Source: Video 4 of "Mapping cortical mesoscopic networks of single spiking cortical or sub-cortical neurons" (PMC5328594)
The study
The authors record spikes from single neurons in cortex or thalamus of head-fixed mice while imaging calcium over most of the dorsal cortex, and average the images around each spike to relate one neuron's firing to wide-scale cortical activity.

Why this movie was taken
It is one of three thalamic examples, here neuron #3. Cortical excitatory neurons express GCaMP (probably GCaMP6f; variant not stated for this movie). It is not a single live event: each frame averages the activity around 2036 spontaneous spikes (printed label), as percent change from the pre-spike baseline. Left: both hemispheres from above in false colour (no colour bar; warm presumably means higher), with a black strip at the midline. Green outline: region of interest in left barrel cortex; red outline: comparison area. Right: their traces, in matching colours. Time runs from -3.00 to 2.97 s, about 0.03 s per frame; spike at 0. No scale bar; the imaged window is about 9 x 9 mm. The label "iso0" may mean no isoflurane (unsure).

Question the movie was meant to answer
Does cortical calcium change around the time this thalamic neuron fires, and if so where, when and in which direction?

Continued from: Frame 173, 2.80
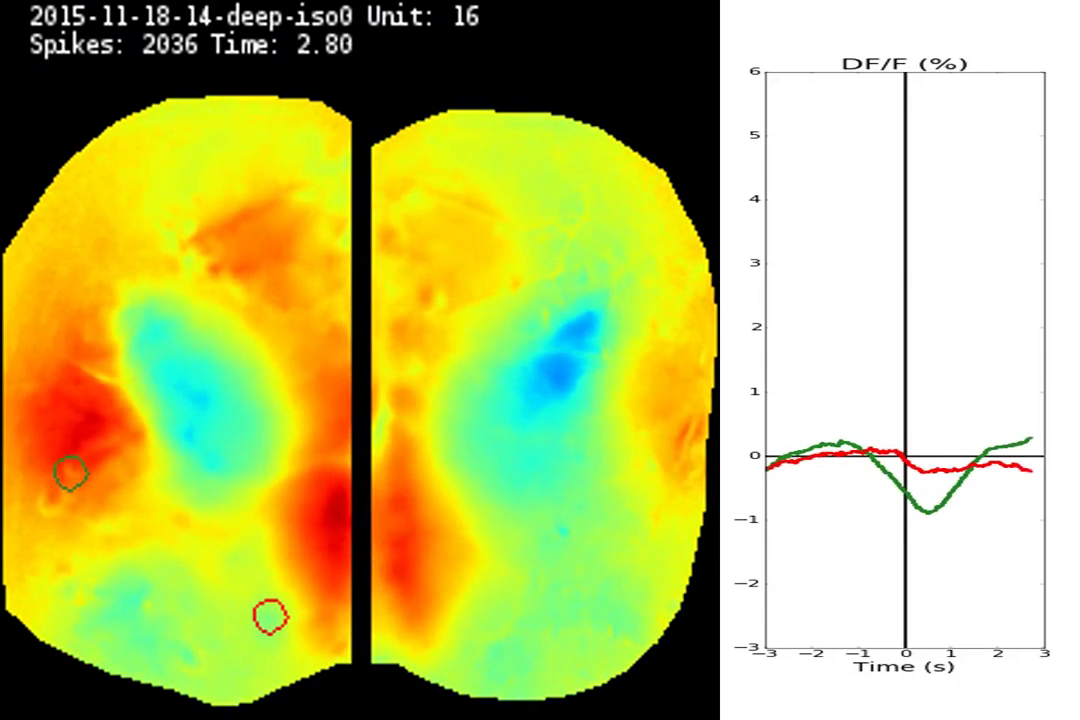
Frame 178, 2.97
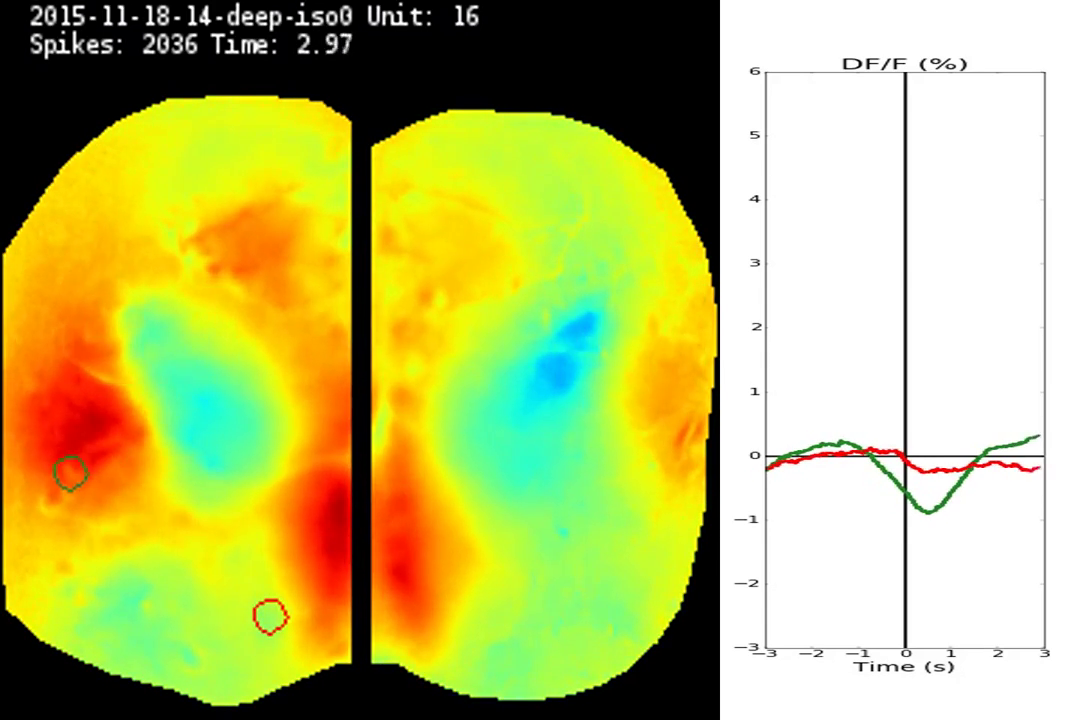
Cortical networks change little as the movie ends, continuing the slow late drift. Left barrel cortex edges up from about 0.28% to 0.32%, strongest just anterior to the outlined region, and left retrosplenial cortex strengthens slightly. The left limb trough shallows from its edges inward, while the right keeps its anterolateral core. Separate local recovery, or unequal thalamic drive, could explain that mismatch. The posterior medial area rises slightly, to about -0.2%.

Cortex therefore does not settle to baseline within three seconds, as expected if slow ongoing fluctuations run through the average. I called this late signal large, but it is only about a third of the 0.9% barrel trough. Barrel decline began about 1.3 s before the spike, steepened only modestly around it, and reversed near 0.5 s. The change best timed to the spike is the broader one, from about -0.2 s to 0.3 s, when left limb, retrosplenial and midline areas fell together. This thalamic neuron thus probably fires as a mainly left-sided, widespread withdrawal of cortical activity gathers speed; the average cannot show which drives which, or exclude blood-volume effects.

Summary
Thalamic relay cells and cortical excitatory neurons are known to drive each other, while the thalamic reticular nucleus restrains relay firing. GCaMP reports local cortical populations with a lag, averaged here around 2036 spikes of one thalamic neuron and scaled to each area's own pre-spike level.

From -3 to about -1.3 s, activity rose slowly, organising into a barrel, retrosplenial and medial frontal network. Barrel cortex then fell quiet while limb somatosensory or parietal areas kept rising on both sides, holding a plateau on the left from -0.65 s and peaking near -0.3 s (the right anterolateral part near -0.2 s). From about -0.2 s most of the sheet fell together through the spike: left limb, retrosplenial and midline cortex dropped fastest, until retrosplenial cortex levelled off near 0.25 s. Barrel calcium fell more steadily, from 0.2% to about -0.9% near 0.5 s, and left limb cortex reached its own trough only at about 1.1-1.2 s. Barrel and midline areas became active again from about 1.3-1.9 s and, after partly separating, barrel and retrosplenial cortex were still high at 2.97 s. Withdrawal and return of shared excitation probably explain this, perhaps with local inhibition.

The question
Yes: cortical calcium changes around this neuron's spikes, mainly downward and mainly on the left, with bilateral retrosplenial and limb involvement. Two components overlap. Barrel cortex falls from about -1.3 s, passes -0.5% at the spike and bottoms out near 0.5 s. A broader fall begins near -0.2 s: the left-hemisphere rate triples, from about -0.3 to -0.8% per second, and the right turns from nearly flat to about -0.5% per second. No area is visibly excited by the spike, unlike the two other thalamic examples (Videos 2 and 3), where the chosen area rises by 1% or more near spike time. The 0.34 s frame shows the left-sided network; 1.11 s shows the deficit centred on left limb cortex while right lateral cortex is active.

The movie answers where, when and in which direction fairly clearly, but the whole question only partly. Late signals at 2.97 s, no shuffled-spike control and possible blood-volume effects leave the specificity and size uncertain; plain GFP can show changes of about 1% in mouse cortex (PMC12119086). The left bias exceeds the side difference in Video 1, filmed over the same field, so unequal signal strength alone does not explain it. The recorded side is not stated here; Videos 1 and 2 used right-hemisphere neurons, and if this one did too, the trough is mainly contralateral and direct thalamocortical input would not easily explain it. Cause cannot be read from an average.

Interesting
1. Left barrel cortex leads left limb cortex twice, by about 1 s at the peak and 0.6-0.7 s at the trough, with intermediate times between them. This could reflect a slow sequence through connected areas, two areas with different inputs, or movement passing from whiskers to limbs. I am fairly sure of the order, unsure of the cause. Video of whiskers and limbs, and silencing barrel cortex, would separate these.

2. Limb areas are high at -0.51 s while barrel and retrosplenial cortex fall, and low at 2.97 s while those areas are high. This may indicate competing networks, but around the spike, and on the right near 2.2 s, limb and midline areas fell together, so confidence is low. Long spontaneous recordings could test for anticorrelation.

3. The widespread fall starts about 0.2 s before the spike and runs through it, so the neuron may fire during cortical withdrawal, perhaps on rebound from inhibition. I am fairly sure of the timing; rebound is a guess. Intracellular thalamic recording, separating bursts from isolated spikes, would test it; haemodynamic correction should come first, because branching vessel-like streaks cross the deepest part of the trough.

